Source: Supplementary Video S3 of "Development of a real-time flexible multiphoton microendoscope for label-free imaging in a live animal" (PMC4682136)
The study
The authors build a two-photon microendoscope, a 2.2 mm wide scanning probe at the end of a 5 m optical fibre, and test it on unstained fixed or fresh tissues and on the kidney of living, anaesthetised mice.

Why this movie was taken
It belongs to the in vivo test. One kidney is raised from the body, clamped between two tongue depressors and placed beneath the probe. Nothing is stained. Red is two-photon autofluorescence, meant to report intracellular flavins in epithelial cells of the kidney tubules; green is second harmonic generation, meant to report collagen of the kidney capsule. Excitation is at 810 nm. One round field about 450 µm wide, scanned in a spiral at 4 frames per second; the clock at top left is real time (apparently min:s, 00:00 to 01:23). Scale bar 50 µm. Fine periodic striations near the field border can come from the spiral sampling. Imaging depth and whether this kidney is healthy or fibrotic are not stated for this movie.

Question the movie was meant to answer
What can be seen of a living kidney from its intrinsic signals over this larger field, and how does the image behave over time in a breathing animal?

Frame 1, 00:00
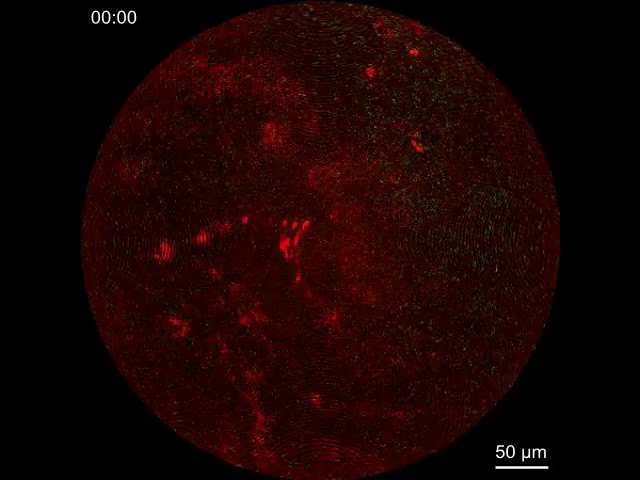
This is the outer cortex of a living mouse kidney, seen through its own molecules. Beneath a thin collagen capsule lie coiled tubules, mostly proximal in mouse superficial cortex, whose epithelial cells reclaim salt, glucose and protein from the filtrate. That transport runs on densely packed mitochondria, and their oxidised flavoproteins are the intended autofluorescence source; NADH and lysosomal pigment can also contribute at 810 nm. Fibrillar collagen generates the second harmonic because its triple helices are aligned and lack inversion symmetry. Blood in the peritubular capillaries keeps this metabolism supplied, while each breath can push the organ against its clamp, so the recording tests whether one tissue plane stays in view.

At the start, the tubular epithelium is only partly resolved: broad, dim autofluorescent patches probably belong to tubule walls, but no complete epithelial ring around a lumen can be traced. Much brighter foci, up to roughly 10 µm, and an irregular cluster about 50 µm long stand out near the centre and to one side. They may be lysosome- or lipofuscin-rich parts of tubule cells, or interstitial cells; their striping is probably sampling or motion. Collagen gives only faint speckle on the opposite side, without clear fibres, so the focal plane probably lies mostly below the capsule or grazes it obliquely. A single frame cannot show breathing or flow.

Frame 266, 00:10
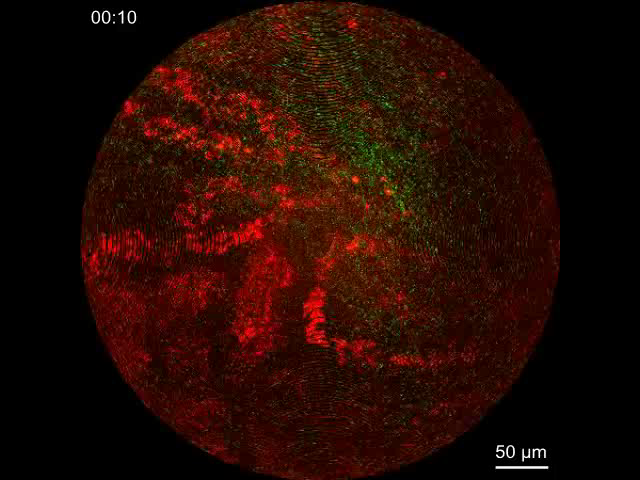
The living cortex is moving in depth relative to the probe, so different layers pass through focus; metabolism and collagen probably have not changed. The anatomy of the opening scan is gone by the second scan and does not return in this interval: an arched, beaded tubule wall replaces it, and none of the first foci can be matched. That scan may belong to another place or moment. By 00:02 the arch gives way to differently shaped walls, which dim almost to nothing from 00:03 to 00:05 and then come back in reverse order, the arch last. From 00:08 a capsular collagen sheet spreads over the same tubules, and by 00:10 it has retreated to a band along one side. The order capsule, arch, other walls, darkness fits increasing depth, so the dark seconds were probably too deep to see rather than a loss of contact.

On top of these slow excursions the tissue jerks about 20–30 µm in one constant direction and back within roughly one scan, at least six times between 00:02 and 00:10, often at spacings near multiples of 0.8 s. Breathing is the likely driver.

The tubular epithelium is now much clearer: granular bands run beside dark gaps that could be lumens or peritubular capillaries. The granules probably mark mitochondria- or lysosome-rich cytoplasm.

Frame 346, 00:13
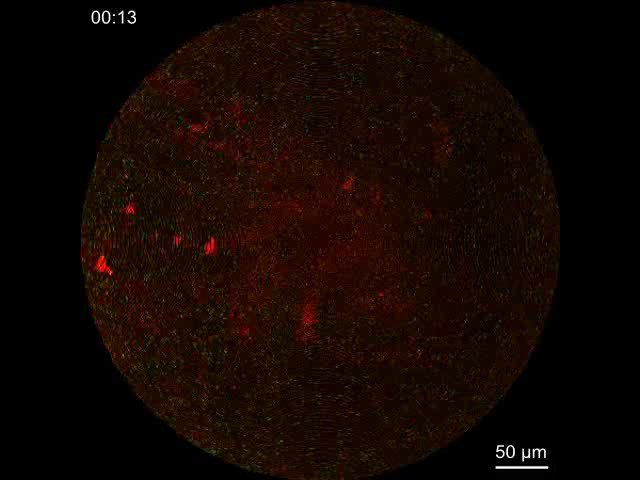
The cortex keeps its place for about three seconds apart from brief jerks, then abruptly leaves the focal plane, probably by lifting out through its capsule. The same granular epithelial bands stay within about 10 µm between jerks; at 00:12 and 00:13 the tissue shifts 20–30 µm in the direction seen before and is back about a scan later, as expected of breathing. Capsular collagen waxes and wanes beside the tubules, consistent with small depth movements.

In the last scan before the loss, collagen spreads from its band across the opposite side of the field and is stronger than at any time since 00:10. Tubular autofluorescence and collagen harmonic signal then collapse together within roughly half a second. Flavin oxidation could not erase a collagen signal, so displacement or lost optical contact is far likelier than a metabolic change, and the capsule arriving first fits a focus leaving outward, unlike the deep excursion at 00:03–00:05.

A faint remnant persists at one bright tubule segment, supporting grazed epithelium there. At least one compact focus lies in a formerly dark gap, so another layer, perhaps including interstitial or subcapsular cells, may now be in view.

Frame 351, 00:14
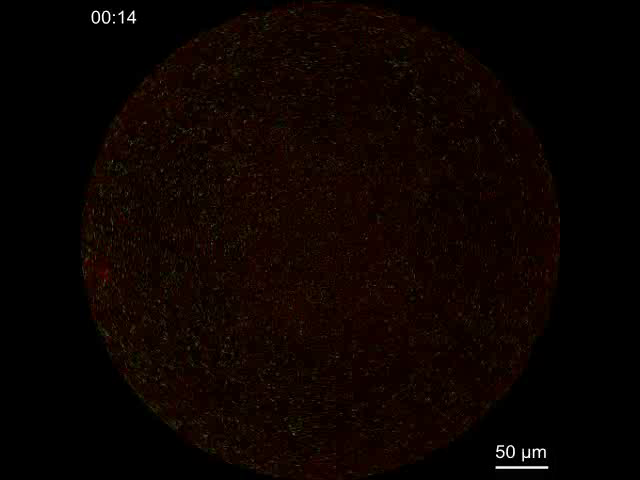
The cortex has now moved almost wholly out of the two-photon focus, finishing the departure that began at 00:13. The compact foci and the last dim tubular epithelium hold steady, then disappear between two successive views, about one scan (a quarter of a second) apart. Only the brightest focus, at the field edge, leaves a blurred trace in nearly the same place, so the tissue moved mainly in depth rather than sliding sideways.

Interrupted blood flow could chemically reduce mitochondrial flavoproteins and dim them, but typically over seconds, and it would not erase lysosomal pigment as well. The cells are therefore probably unchanged but unseen. So sharp a loss fits the focus lifting off the kidney surface, or broken contact, better than a gradual descent into scattering tissue. However, no collagen sheet was caught crossing the field in this interval, so exit through the capsule remains unproven. A breath could move the kidney this fast, but a single departure cannot identify one.

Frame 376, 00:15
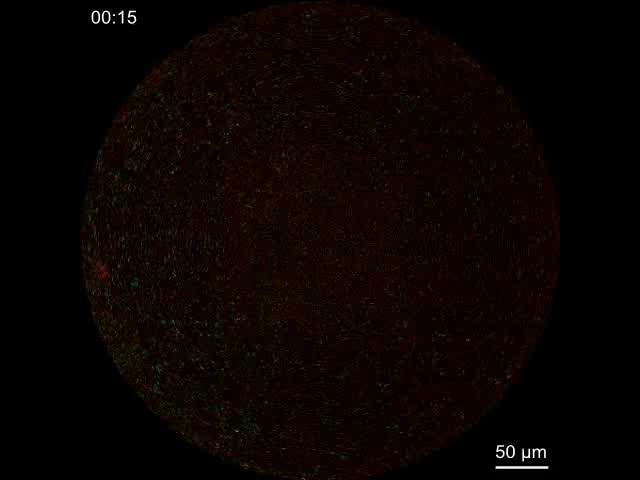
The cortex stays out of focus for roughly another second, with no tubule wall or full capsular sheet returning. Each breathing-like jerk of the previous seconds lasted only about one scan, so one of these should already have ended. A lasting shift of the kidney or probe, or a refocus, now looks more likely than one breath, although smaller breathing movements could continue unseen.

One autofluorescent focus at the field edge persists in nearly the same place, so that side of the tissue probably still lies within reach of the focus. This makes complete loss of optical contact less likely than I suggested. Sparse harmonic flecks also lie along the same side throughout, and the signal there stays about 1.7 times that of the far side in every scan. Flicker of the detector would not favour one side so steadily, so the nearest part of a tilted capsule is probably still just within reach. Nothing here reports a change in tubule metabolism.

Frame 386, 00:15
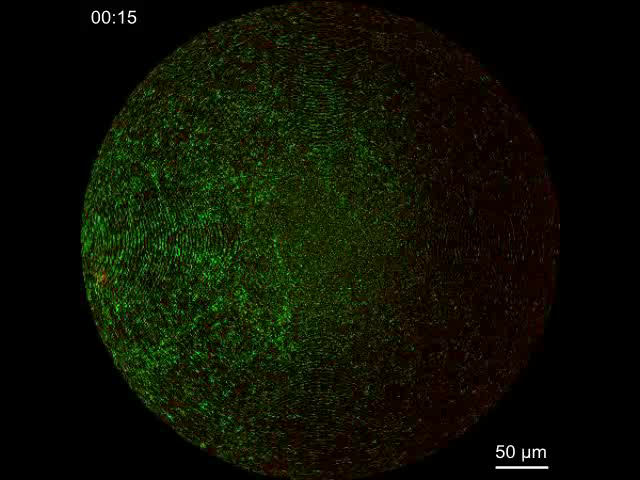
The kidney's collagen capsule swings back into the focal plane within about one scan, after more than a second almost out of view. Second harmonic signal fills the side where the autofluorescent focus had persisted and fades across the middle, leaving the far side dark. That gradient fits a tilted or curved capsule cutting obliquely through the focus. Collagen could not be laid down this fast, so the tissue or the focus must have moved. The autofluorescent focus barely shifts sideways, so the movement was again mainly in depth.

Tubular epithelium has not returned with the collagen. The focus is therefore probably arriving from outside the kidney and meeting its surface first, which supports departure through the capsule. The persistent focus may be a cell in or just beneath the capsule.

The absence lasted about 1.3 s, several times longer than the one-scan jerks seen before it, so an ordinary breath is an unlikely cause; refocusing by the operator or a settling of the clamped kidney fits better. The collagen looks mostly granular with a few short strands, and the regular striping is probably sampling.

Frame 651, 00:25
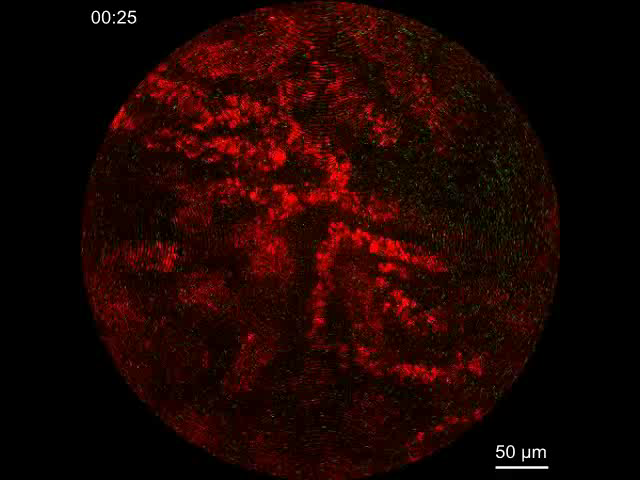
The probe's focus has passed through the capsule into living tubules, gone deeper, then come part of the way back. At 00:16 compact autofluorescent foci seen during the departure at 00:13 lie within the collagen, so they sit at capsule depth. Tubular epithelium fills the field by 00:17 with collagen still along one side. The arched wall holds until late in 00:18, then within about one scan gives way to dimmer, differently shaped walls like those of 00:02. At 00:21 the arch returns just as quickly, with faint harmonic signal on the same side, and it stays to 00:25. Capsule first, then arch, then other walls supports a focus arriving from outside the kidney.

Coiled tubules explain the changing shapes: each depth cuts a bend differently, so the brightening probably reflects depth rather than flavin oxidation. The arched wall, roughly 10–15 µm thick, fits one epithelial layer; its granules could be mitochondria or lysosomes, and the dark gaps beside it lumen or capillaries.

Brief jerks of about 25 µm, always the same way, continue throughout, spaced near multiples of 0.85 s. About 70 a minute fits breathing under anaesthesia. The two-second stay in the deeper layer is too long for one of these and favours refocusing or settling.

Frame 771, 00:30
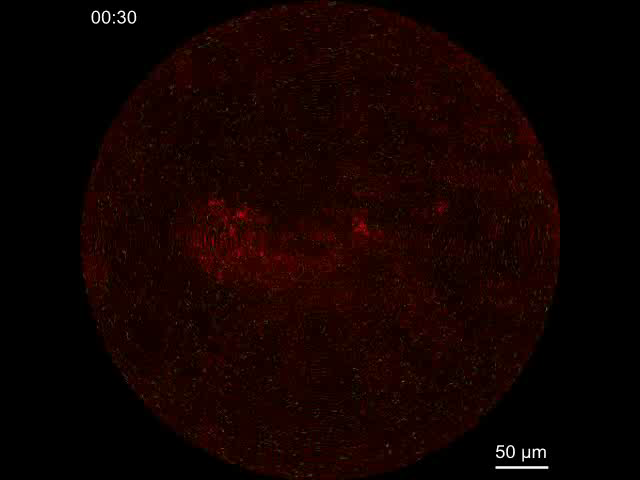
The kidney first slides sideways to a new patch of cortex, then the focus sinks through the tubule layer until too little of its autofluorescence can be recovered. At 00:26 the arched wall is carried bodily across the field, about 90 µm in one scan and as much again within the next few, and unfamiliar tubule segments take its place; such a step fits repositioning or a slip better than breathing. The new arrangement holds for about two seconds, with weak collagen signal along one side. Brief jerks in the breathing direction continue: at 00:28 one thins the bright wall and shows curved tubule profiles beside it, and the wall is back a scan or two later.

At 00:29 the plane changes within about one scan. The walls give way to a dim, crescent-shaped tubule, the collagen signal disappears, and the crescent holds for over a second before shrinking to a faint patch and a few foci.

This stepwise exit, without a capsular sheet, contrasts with the abrupt loss at 00:13 and favours going deeper, where scattering and haemoglobin absorption weaken two-photon signal. Metabolic dimming alone would not redraw the walls.

The elongated dark zone, roughly 90 µm wide, could hold a vessel or less fluorescent distal tubules; its shape fits a glomerulus poorly.

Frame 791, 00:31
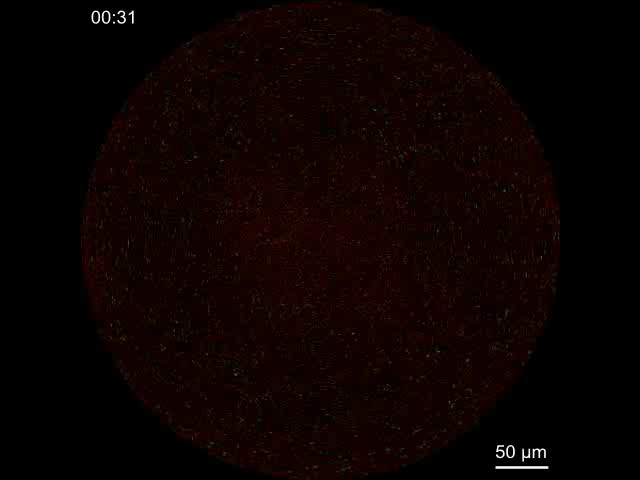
The tubular epithelium has now moved completely out of the probe's reach. The last patch of wall and its foci lose their outlines within about one scan, leaving a diffuse central glow that fades over the next scans; for the rest of the interval, no epithelium or capsular collagen rises above the flicker. Reduction of mitochondrial flavoproteins would normally take seconds and should spare lysosomal pigment, so the cells are most likely unchanged but unseen.

The faint haze left in the centre could be scattered autofluorescence from tubules above or below the focus, but background from the probe would look similar, so it does not prove that tissue is still there.

This final step came after more than a second at the deeper, crescent-shaped tubule, and no collagen appeared before or during it. At 00:13 a collagen sheet had spread across the field just before the loss, and harmonic flecks then stayed on one side; here the harmonic signal is equally low all round. A deep exit is therefore the better reading. If epithelium returns before collagen, depth would be favoured further; capsule first would favour lift-off.

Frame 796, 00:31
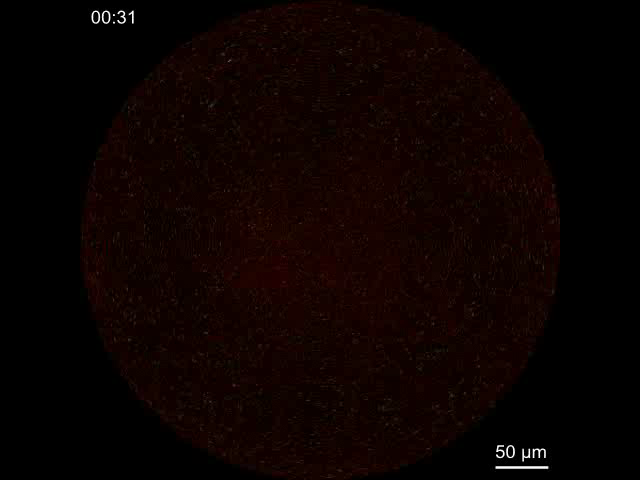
The kidney stays out of two-photon focus, with no tubule wall, compact focus or capsular collagen emerging above the flicker between scans. Less than a second has passed, but the breathing-like jerks of the last half minute each lasted about one scan, so a refocus or a lasting shift of the clamped organ is likelier than a pause within one breath.

The weak central autofluorescence haze persists without gaining any cellular outline. It could be light from tubule epithelium outside the focal plane, but steady probe background would look the same, so it says nothing about flavin oxidation or cell health. At the loss around 00:14, one focus at the field edge and weak harmonic signal beside it stayed visible; here no such landmark remains, which fits a focus buried in tubules better than one hovering at a tilted capsule. The order in which epithelium and collagen return remains the best test.

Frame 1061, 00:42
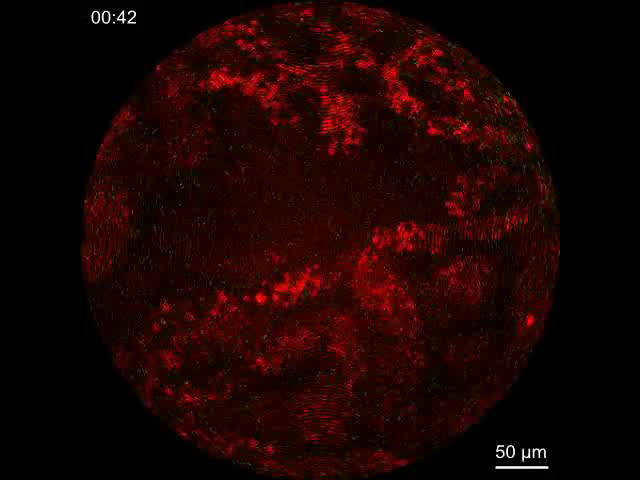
The kidney has come back into focus, and the plane rises through the tubules to the capsule before sinking into the tubules again. The dim crescent of 00:29 reappears first, at 00:32, then the brighter walls by 00:33, and at 00:34 a collagen sheet spreads over them. Collagen thins and retreats to one side from 00:37 to 00:39 while tubule walls strengthen. By 00:40 the walls of 00:27–00:28 and 00:33 have re-formed within a few micrometres, and they barely move to 00:42 except for brief breathing-like jerks. Cells that reappear unchanged were hidden by depth, not altered in metabolism. Five seconds is slow for a breath, so refocusing or settling is likelier.

Crescent, walls, then capsule is the exit at 00:28–00:31 in reverse, with no collagen ahead of the epithelium, so that loss was almost certainly a deep one.

Several compact autofluorescent foci lie within the collagen layer, persist as it thins, then fade or merge into deeper epithelium. They may be subcapsular cells, perhaps macrophages, or the tops of tubules. The beads in the walls are several micrometres wide, too large for single mitochondria, so lysosome clusters probably contribute alongside flavins.

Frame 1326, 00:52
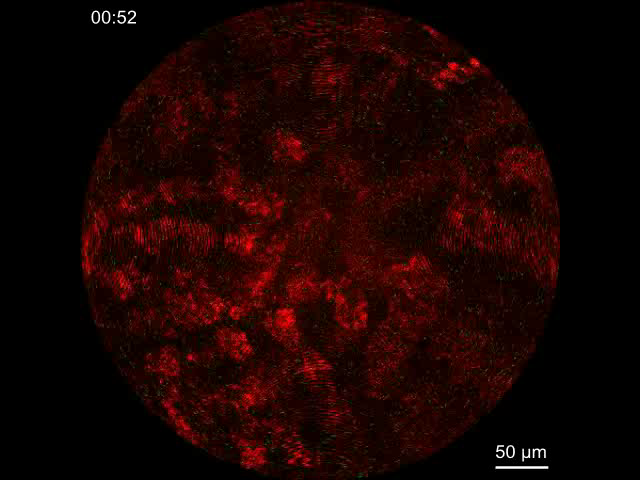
The kidney keeps shifting under the probe, but the focus now appears to stay among the tubules: strong epithelial autofluorescence appears at 00:44 and again at 00:52, and no capsular collagen sheet is seen. The walls visible at 00:42 begin to slide sideways by 00:43 and are replaced by 00:44, and again through 00:45–00:46, so fresh patches of cortex are passing by, perhaps with some change of depth. Slender, dim walls then largely keep their arrangement from 00:47 to 00:49. Two of them run roughly parallel about 40 µm apart and could be opposite sides of one tubule cut lengthwise.

At 00:50 this layer slides about 120 µm and faint rounded patches come in. Early in 00:52, with almost no sideways movement, they brighten within about one scan as beaded walls appear, probably because the plane rose within the same tissue. Among them is most of a beaded ring around a dark core some 40 µm wide, its ridge about 65 µm across: perhaps a tubule around an open lumen, or one looping round a vessel.

The redrawn anatomy favours displacement over flavin oxidation, though changed laser power or gain could contribute to the brightening. Steps this large fit repositioning or slips better than breathing.

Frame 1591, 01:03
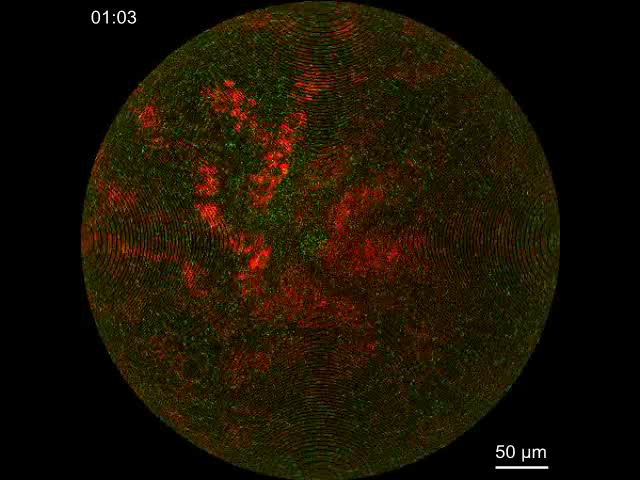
The cortex is moving back and forth in depth with little lasting lateral displacement, and at the end its capsule sweeps through the plane. The patches of 00:52 give way late in 00:54 to a winding, beaded epithelial wall with faint harmonic signal around it. The earlier layer recurs at 00:58, including the beaded ring, now nearly closed around its dark core; it almost vanishes by 00:59, then the winding wall returns by 01:01 within a few micrometres of its former place. Each cycle lasts several seconds, whereas breathing-like jerks of about 25 µm, at 00:56, 01:00 and 01:02 among others, last one scan and recur on a grid near 0.9 s. Breathing therefore probably rides on slower refocusing or settling.

At its clearest, the winding wall is roughly 20 µm thick and encloses dark spots several micrometres wide. These are probably nuclei, which lack flavin-rich mitochondria, though some could be narrow lumens. The smoother, dimmer bands opposite may be another nephron segment or tubules slightly out of focus.

At 01:03 strong harmonic signal spreads over the whole field for one scan while the tubules still show through, then falls to a haze as the walls thin and dim. The capsule has probably just been crossed, with the focus moving outward.

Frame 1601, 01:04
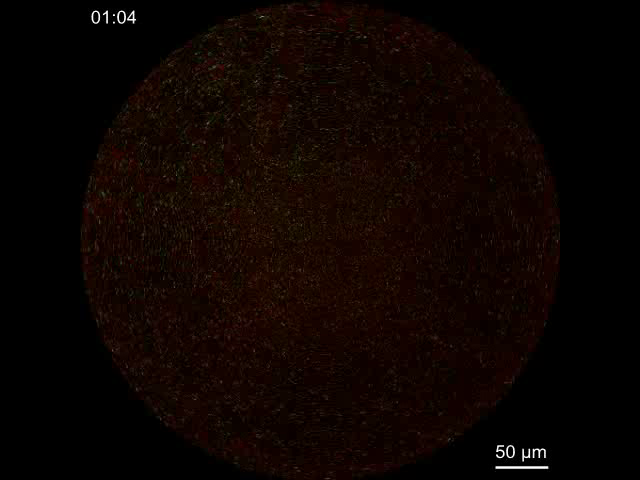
The cortex leaves the probe's focus again, and the winding epithelial wall and the dimmer bands opposite it vanish together within roughly one scan. No tubule outline survives at 01:04. Tubule cells could not lose flavin fluorescence and lysosomal pigment that quickly, so a jump in depth or broken contact is far likelier than a metabolic change.

The harmonic haze falls steeply in the same step but not completely: a weak excess remains on one side, about twice the level opposite. With a collagen sheet crossing just before the tubules went, this fits a focus lifting out through a tilted capsule whose nearest part is still faintly within reach.

A similar outward loss came near 00:14, whereas tissue was lost in steps and without collagen near 00:31. Such widely spaced events do not fit ordinary breaths, which here seem to last about one scan; slips of the clamped kidney or refocusing are better candidates.

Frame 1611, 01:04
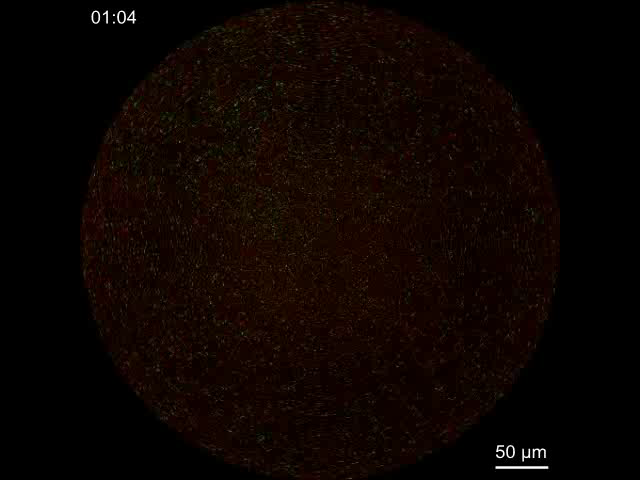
The cortex remains out of two-photon focus, with no tubule wall, compact focus or capsular sheet emerging. Only about one or two new scans separate these views and the clock still reads 01:04, so this pause alone cannot distinguish a slip of the clamped kidney from refocusing. It also gives no evidence of a change in flavin oxidation.

Sparse harmonic flecks rearrange from scan to scan but stay on one side, where the signal remains about twice that of the side opposite. They form no fibre or sheet, yet an excess that keeps its side probably comes from the nearest part of the tilted capsule, just out of focus.

A weak central autofluorescence haze remains, much like the one at 00:31. Its recurrence in the middle of the field after separate losses of tissue makes steady background from the probe somewhat likelier than scattered light from tubules, although out-of-focus epithelium is still possible.

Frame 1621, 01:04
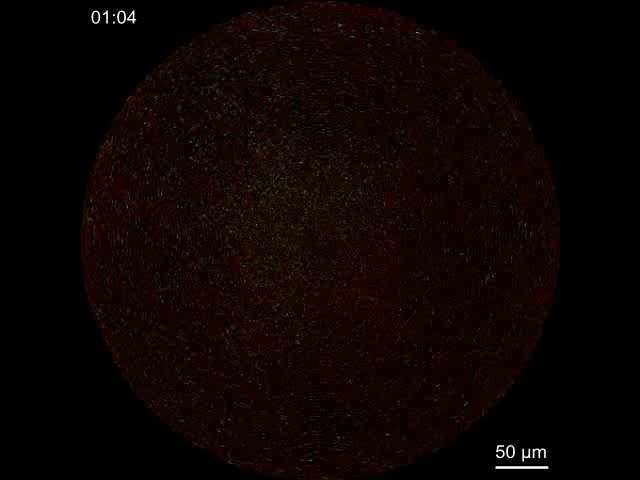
The cortex remains out of two-photon focus: no tubule wall, compact focus or capsular sheet returns, and the clock still reads 01:04. The kidney has now stayed displaced, or out of contact with the probe, for about a second, already longer than any of the one-scan jerks that probably mark its breaths.

The harmonic flecks weaken slightly without joining into fibres or a sheet, but they still favour the same side, about twice the level opposite. That steady asymmetry makes weak light from a tilted capsule likelier than detector flicker, with the capsule no nearer than before. The weak glow in the middle of the field persists and shifts slightly in its balance between the two channels, but by little more than the scan-to-scan flicker. With no cell outline in it, the glow still fits probe background at least as well as light from out-of-focus epithelium, and it cannot report flavin oxidation in the tubule cells.

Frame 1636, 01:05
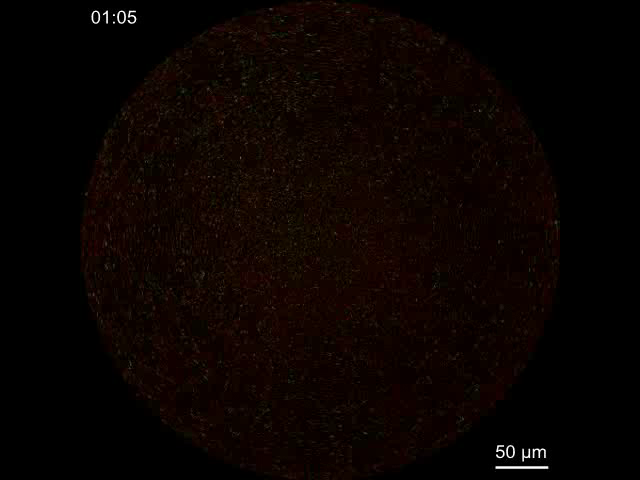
The cortex is still out of two-photon focus as the clock turns to 01:05, with no tubule wall, compact focus or capsular collagen sheet returning. The kidney has now been displaced, or out of contact with the probe, for about a second and a half. Nearly two breathing cycles at the rhythm suggested by the earlier jerks would fit into that time, so a slip in the clamp or a refocus is likelier than one breath.

The glow in the middle of the field becomes somewhat weaker and less distinct over about two scans, without gaining any cellular outline, and the rest of the field dims with it. That shared fall leaves open both less scattered light from tubule epithelium and a small change in background, and it says nothing about flavin oxidation. Harmonic flecks appear in new places without joining into fibres, but their excess on one side persists at a lower level, so weak light from the tilted capsule probably still reaches the probe.

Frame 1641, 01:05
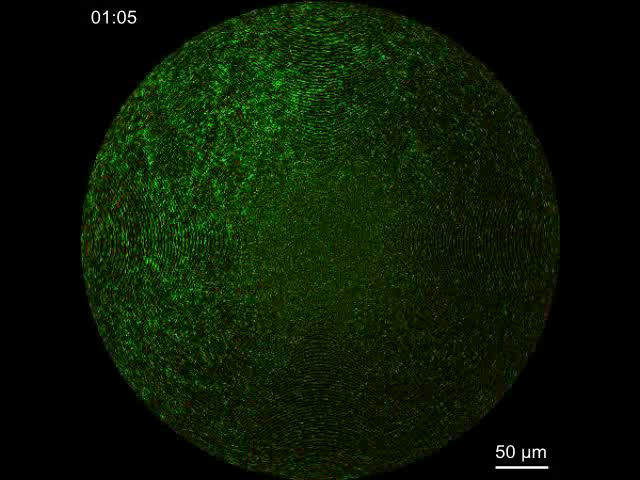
The kidney's collagen capsule returns to the focal plane within about one scan, ending more than a second and a half in which no tissue could be resolved. Second harmonic signal rises strongly along one side and fades across the middle, as at 00:15, which again fits a tilted or curved capsule cut obliquely; it is the side where weak harmonic signal had persisted. A weaker gap about 40 µm across within the collagen may be where the capsule's contour dips out of the plane. The texture is granular, with no clear fibres.

Tubular autofluorescence has not returned with it, so a general recovery of laser power or gain is unlikely. Capsule before epithelium favours a focus arriving from outside the kidney, matching the collagen sheet that crossed just before the 01:04 loss, so that loss was probably a lift-off. An absence this long, much like that at 00:14–00:15, outlasts the one-scan jerks that probably mark breaths; refocusing or a slip and recovery of the clamped kidney fits better. If tubules now follow, this reading is strengthened.

